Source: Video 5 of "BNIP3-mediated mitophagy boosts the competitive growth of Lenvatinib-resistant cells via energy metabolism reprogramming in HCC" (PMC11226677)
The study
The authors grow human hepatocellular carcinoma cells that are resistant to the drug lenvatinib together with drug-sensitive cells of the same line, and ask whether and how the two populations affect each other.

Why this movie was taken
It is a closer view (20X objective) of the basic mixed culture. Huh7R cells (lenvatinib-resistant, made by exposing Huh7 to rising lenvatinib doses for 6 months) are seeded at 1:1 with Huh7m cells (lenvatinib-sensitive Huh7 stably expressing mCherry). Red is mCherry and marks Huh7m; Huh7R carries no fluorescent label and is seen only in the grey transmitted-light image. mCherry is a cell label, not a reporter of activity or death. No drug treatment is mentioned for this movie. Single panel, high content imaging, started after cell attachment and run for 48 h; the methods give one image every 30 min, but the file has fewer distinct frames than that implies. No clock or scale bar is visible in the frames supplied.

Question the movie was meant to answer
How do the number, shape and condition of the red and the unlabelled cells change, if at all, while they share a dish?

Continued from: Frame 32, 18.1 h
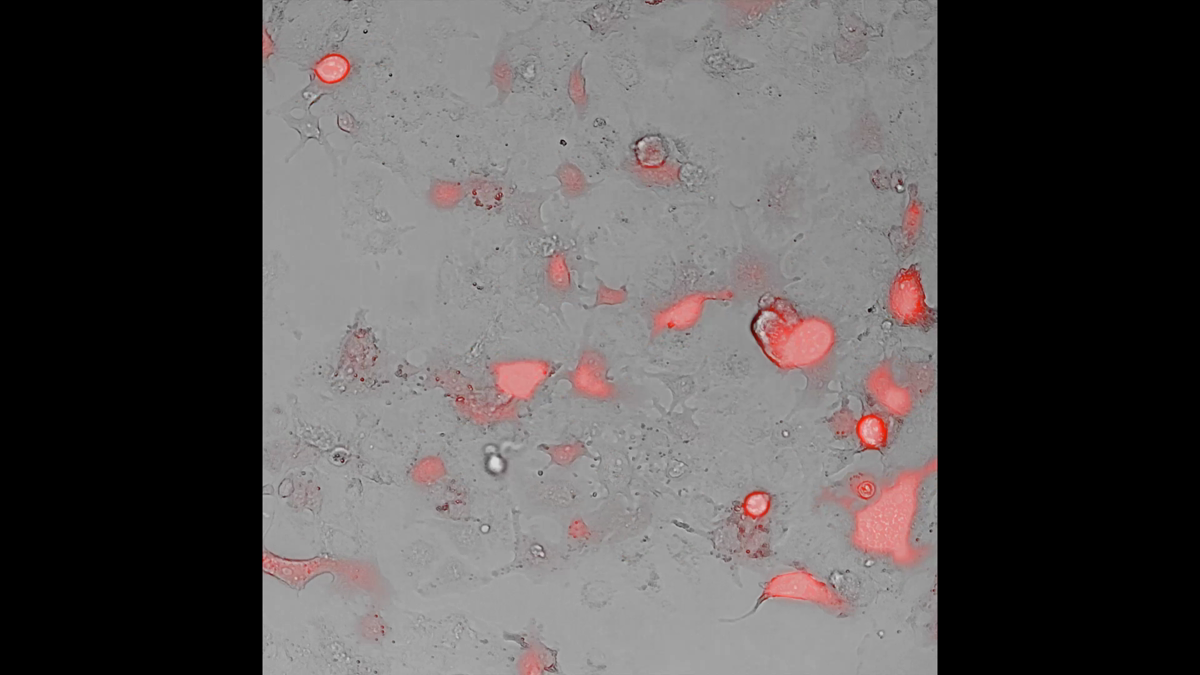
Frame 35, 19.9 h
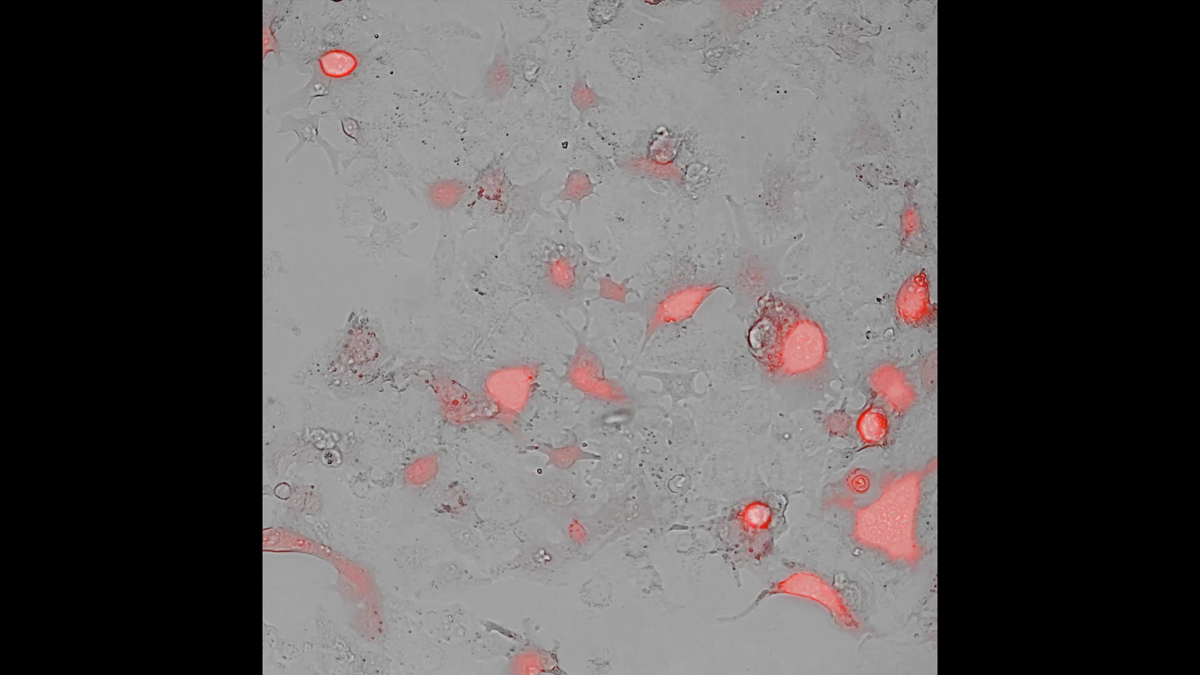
The ragged cell against the broad Huh7m neighbour is probably regaining its grip, not leaking. By 19.9 h its outer part has lost much of its dark refractile rim and become flatter and granular, with scattered mCherry granules like those in the faint cell that contracted here at 14 h. Thinning alone would dim its mCherry, so I now doubt the leakage I raised. A round unlabelled body remains at its edge, so partial enclosure is still possible. The broad neighbour keeps rounding without losing label.

The Huh7m sphere beside the large granular cell now lies further over it, and a thin ruffled margin appears beyond the sphere. The host could be spreading beneath it or starting to wrap it, which reopens engulfment without proving it.

Star-shaped Huh7m cells re-extend their arms, and one long Huh7m cell reaches a faint granular cell. An unlabelled cell now forms a cluster of blebs, possibly early injury.

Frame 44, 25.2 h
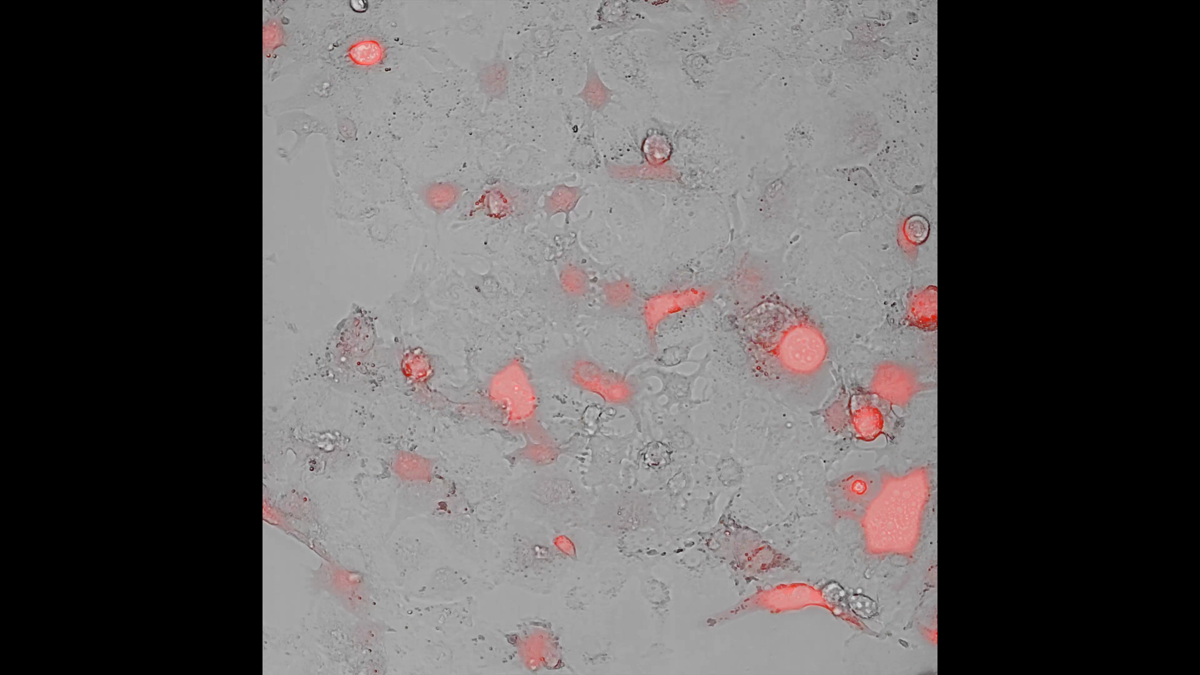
One suspected engulfment now looks more like failed adhesion. The Huh7m sphere beside the large granular cell loses the ruffled margin beyond it by 21.7 h, sits at the host's edge until 24.6 h, then vanishes by 25.2 h while the host stays spread. Loss of the whole body within half an hour fits detachment far better than lysosomal digestion, so the wrapping I considered at 19.9 h is unlikely. Whether the sphere was dead is unknown.

The ragged granular cell against the rounded Huh7m neighbour flattens by 21.7 h and remains spread, confirming recovery. Conversely, another faint granular Huh7m cell extends, then contracts into a knobbly body by 25.2 h, leaving a thin trail; its mCherry brightens probably because it thickens.

At another contact, a round, largely unlabelled body appears by 23.4 h, and an Huh7m cell forms a crescent against it. Early enclosure is possible, but simple overlap is too. Most Huh7m cells persist.

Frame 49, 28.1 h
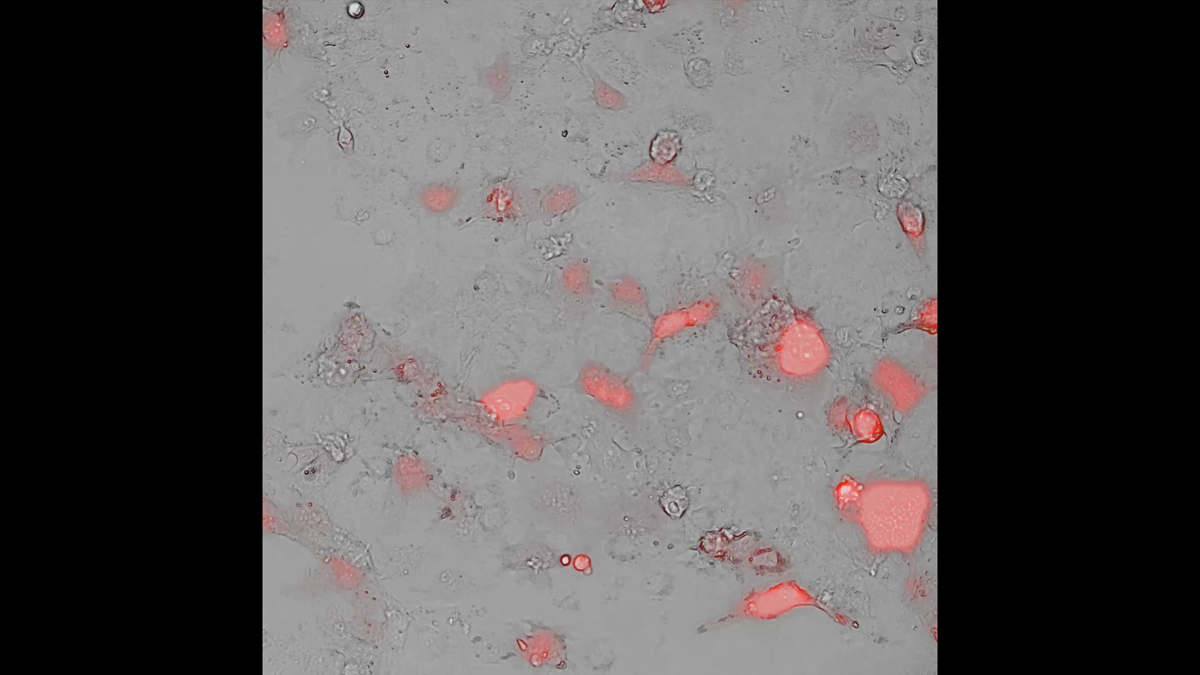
Detachment removes one bright Huh7m cell, while cells of both kinds keep cycling between contraction and spreading. The bright oval Huh7m cell gains a refractile, bleb-like body on its flank at 26.3 h and is gone by 26.9 h, as expected if it let go after injury; an unlabelled cell could have hidden there instead. The refractile unlabelled pair on an elongated Huh7m cell is not lost: by 26.3 h it has flattened into a granular cell region beside that Huh7m cell and stays there. A nearly unlabelled flat cell also rounds into a large oval at 26.9 h and lies flat again at 28.1 h.

The knobbly Huh7m cell I described at 25.2 h has reflattened by 26.3 h, so its contraction was again reversible. Beside the broad polygonal Huh7m cell, a faint flat one draws in around its bright inclusion and blebs by 26.9 h; its fate is open. Another granular cell pulls in its trail and becomes knobbly at one end.

The crescent-shaped Huh7m cell now overlaps a narrower oval body carrying mCherry signal at its edge. This fits enclosure, but equally a labelled cell lying over it.

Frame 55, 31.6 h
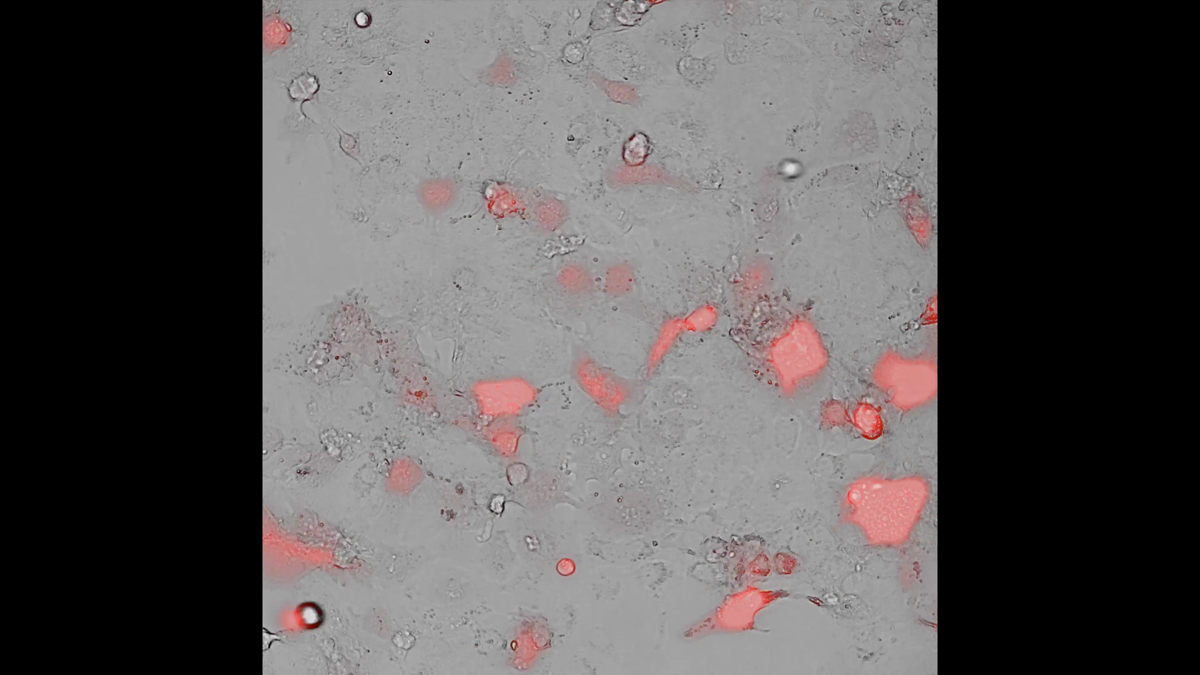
The culture is still producing cells: a faintly labelled Huh7m cell beside the knobbly granular one has probably divided. Its oval body, marked by a dark rim until 29.9 h, becomes a smooth, brighter sphere with a line across it by 30.4 h, and two smaller labelled bodies lie side by side at 31.6 h. Mitotic rounding followed by cleavage fits well, but the daughters have not yet spread. A second division is possible: a very faintly labelled flat cell rounds by 30.4 h with parallel bands inside, and at 31.6 h a small round body and a flattened cell lie in its place.

The blebbing Huh7m body beside the broad polygonal cell loses its blebs by 28.7 h, and a compact remnant with a bright rim then stays at the polygonal cell's corner. Uptake into a vacuole has become plausible, although an overlying cell would look similar; both partners carry mCherry, so this would not be resistant cells consuming sensitive ones.

Loss also continues. A round unlabelled cell disappears by 28.7 h, through detachment or flattening, and out-of-focus bodies, one with mCherry beside it, suggest floating cells. Most attached Huh7m cells remain spread.

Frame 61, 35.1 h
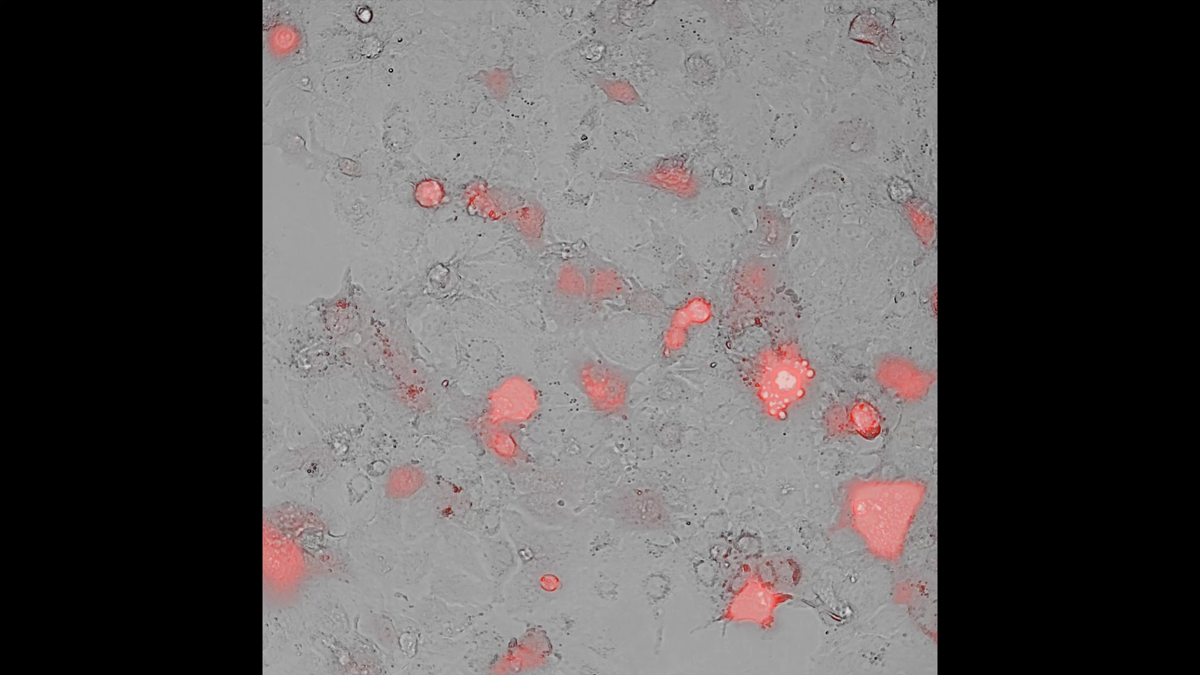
The broad Huh7m cell beside the large granular cell makes the clearest turn toward possible death. It stretches into a smooth teardrop by 34.0 h, then by 35.1 h contracts, with beads of membrane around its edge and a bright, thickened centre. Apoptotic actomyosin contraction fits, though its mCherry is retained and blebbing cells have recovered here before. Its granular neighbour stays spread, but contact alone does not show that it caused this.

Elsewhere a long rounding ends in recovery. The granular cell that balled up against a spread Huh7m cell at 12.9 h flattens beside it between 32.2 and 34.0 h, so about 20 h as a sphere neither killed it nor led to its being swallowed.

Division gains support: from 32.2 h the two small labelled bodies flatten beside each other, as expected of daughters regaining adhesion, and two flat areas lie where the very faint cell had rounded. Another faint flat Huh7m cell rounds into a bright sphere by 34.0 h, perhaps entering mitosis. An elongated Huh7m pair contracts into lobes.

The remnant at the polygonal cell's corner persists, and small bright vesicles lie in that cell nearby; partial uptake is possible, but overlap still fits.

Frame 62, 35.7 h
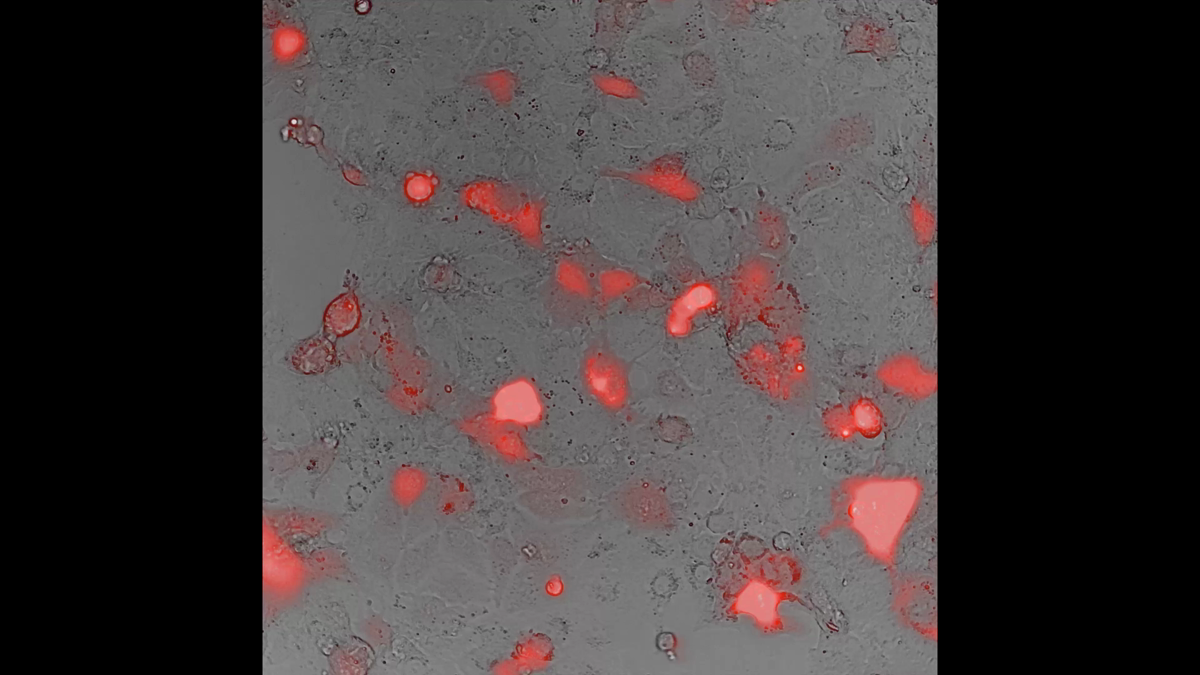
The broad Huh7m cell beside the large granular cell has probably crossed into terminal injury. Its bright, beaded body collapses within half an hour into a ragged, patchy remnant, losing most of its mCherry. Labelled cells elsewhere look brighter, largely an exposure or display change, so dimming here is real. Membrane rupture after apoptotic contraction would release the soluble protein, though detachment of the rounded body could also leave this residue. The granular neighbour persists, but no cause is visible.

Contraction strikes other cells at the same time. Two faint granular cells bordering bare substrate draw in their margins and become rounded bodies with dark rims, and an unlabelled cell nearby forms a cluster of blebs. Earlier cells like these reflattened, so lost adhesion is as likely as death. The Huh7m sphere that rounded by 34.0 h also carries small blebs now, without cleaving; mitosis remains possible. The side-by-side Huh7m pair, probably the daughters, becomes angular, consistent with continued spreading.

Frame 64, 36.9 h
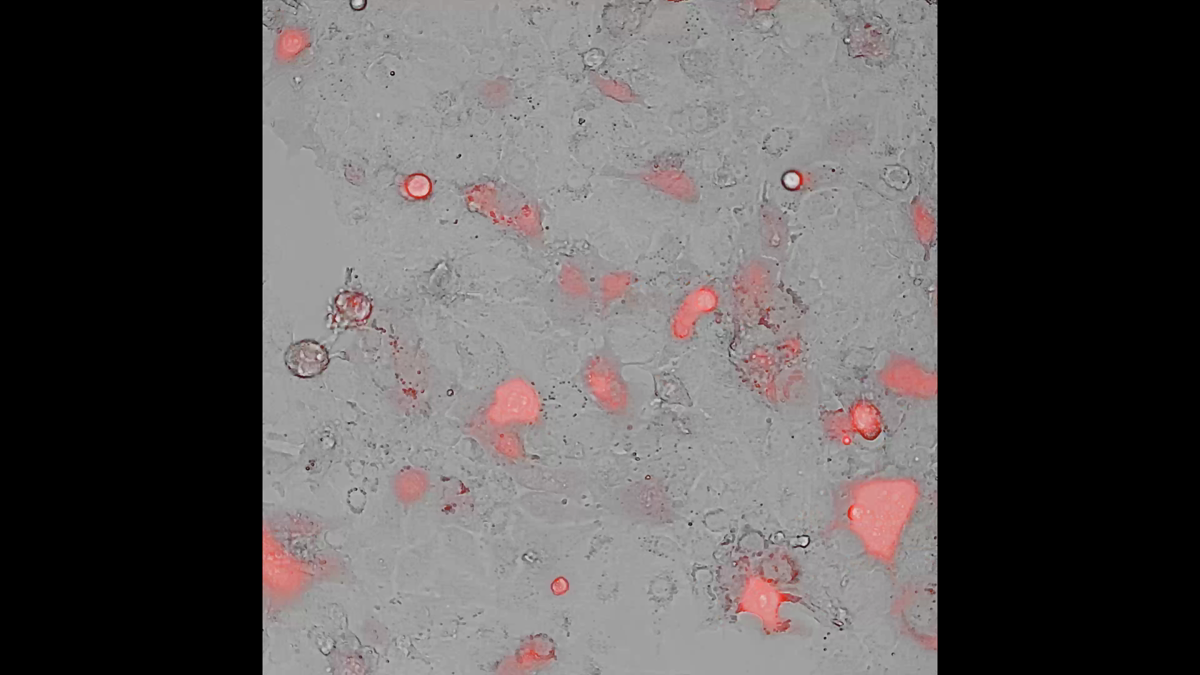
The two faint granular cells beside bare substrate have contracted further and now differ. The upper one was smooth and dark-rimmed and now blebs around its whole edge, while its knobbly neighbour has become a smooth sphere tethered by a thin strand. Both have probably lost most of their adhesion, but death remains unproven.

The collapse of the broad Huh7m cell has proved lasting: only dim labelled patches remain among the granular cells, with about 60% less mCherry than at 35.1 h while other Huh7m cells are back at their earlier brightness. Rupture or loss of most of the cell body fits; recovery is now unlikely.

Nearby, the blebbed cluster at the substrate edge has gone, probably by detaching. A new refractile body with mCherry offset to one side has appeared among flat cells. It may be a loose cell drifting between the two exposures.

The blebbed Huh7m sphere is smooth again and still single, so its blebbing was reversible and it has not cleaved. An oval unlabelled cell becomes angular and sends out a process, a sign of respreading.

mCherry looks paler everywhere as the transmitted image brightens, so this is not label loss. The probable daughters remain spread.

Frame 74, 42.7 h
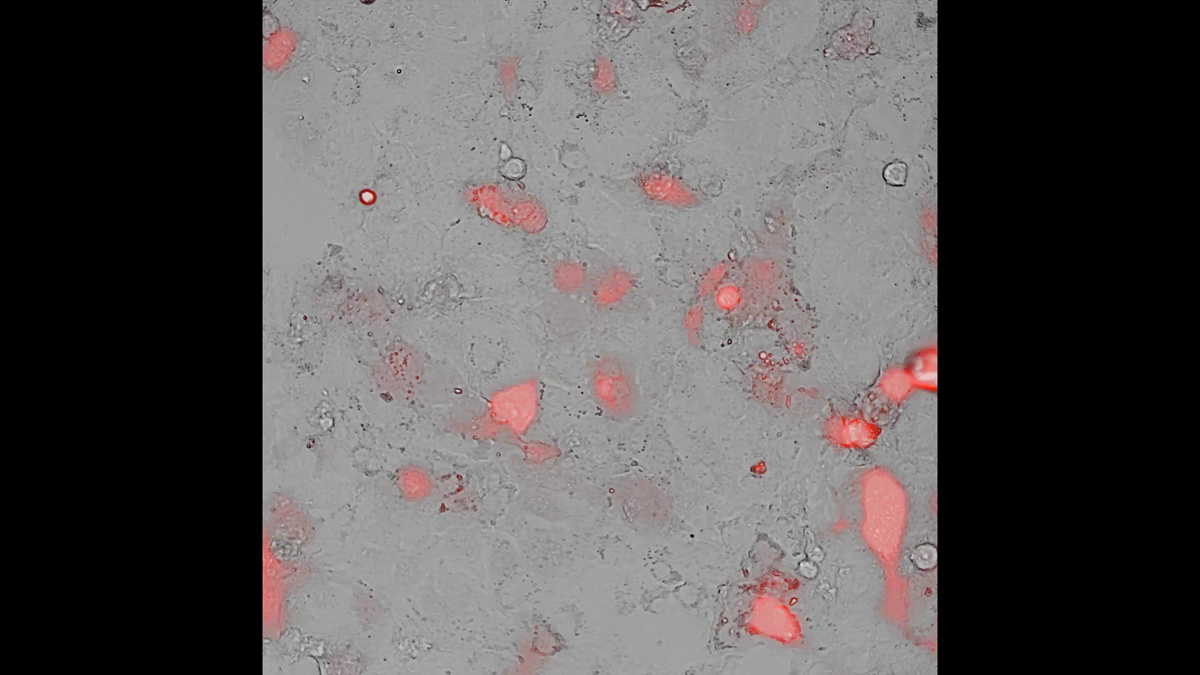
The rounded cells now separate into recovery and loss. The two faint granular cells beside bare substrate have reflattened by 38.0 h, so their blebbing and dark-rimmed rounding were again reversible loss of adhesion. The Huh7m sphere, by contrast, stays undivided through 40.4 h and is gone by 41.0 h, replaced by a loose refractile body and, at 42.7 h, a small dense one. More than six hours without cleavage weakens my mitosis reading; mitotic arrest or injury followed by detachment is likelier. The loose body of 36.9 h is followed at the same place by a bright, ragged Huh7m body at 37.5–38.6 h, which lifts out of focus at 39.2 h and is gone by 40.4 h, so it was probably a drifting, dying cell.

Where the broad Huh7m cell collapsed, bright mCherry vesicles persist among the granular cells from 37.5 h; uptake of its remains fits, as does uncleared debris. The contracted Huh7m pair resolves by 39.2 h into a round cell and smaller elongated ones.

The broad polygonal Huh7m cell stretches into a long-tailed form. Its corner remnant sits at the edge until 41.0 h and is absent at 42.1 h, so surface attachment and release fits as well as digestion. One central daughter from the 7.6 h division balls up by 41.0 h and respreads.

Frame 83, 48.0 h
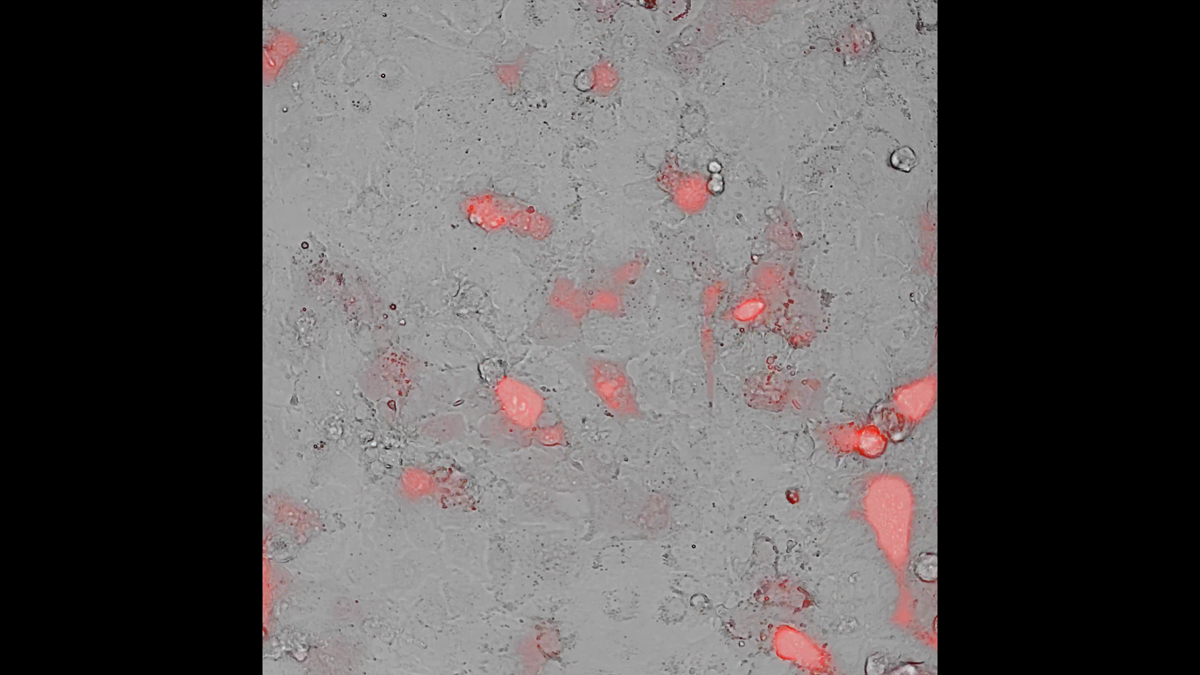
At 48 h, the attached cells are still mostly remodelling their adhesions, not dying. A faint, flat Huh7m cell stays spread until 45.7 h, balls into three refractile, mCherry-positive lobes by 46.2 h, and lies flat there again by 47.4 h. Reversible actomyosin contraction with large blebs fits; multipolar division is less likely because no separate daughters are traceable. Another central Huh7m cell balls up at 43.9 h and is spread again by 44.5 h.

Other Huh7m cells remain motile. One elongates into a thin spindle by 46.2 h, the sphere over the granular cluster lengthens into an oval, and a central pair extends into contact. The tailed cell narrows its rear. Another bright cell draws apart from its granular neighbour and from 45.7 h stays smooth and round, for mitosis or through weak adhesion. A bright two-part Huh7m body forms a distinct sphere, of unclear fate.

Loose bodies disappear by 44.5 h, and most Huh7m cells persist. There is no wave of Huh7m killing in this field, but unlabelled cells have now closed most of the bare substrate while strongly labelled cells have not gained ground. That allows a mild disadvantage of Huh7m; this movie does not report signalling, and unlabelled cells are too flat to count reliably.

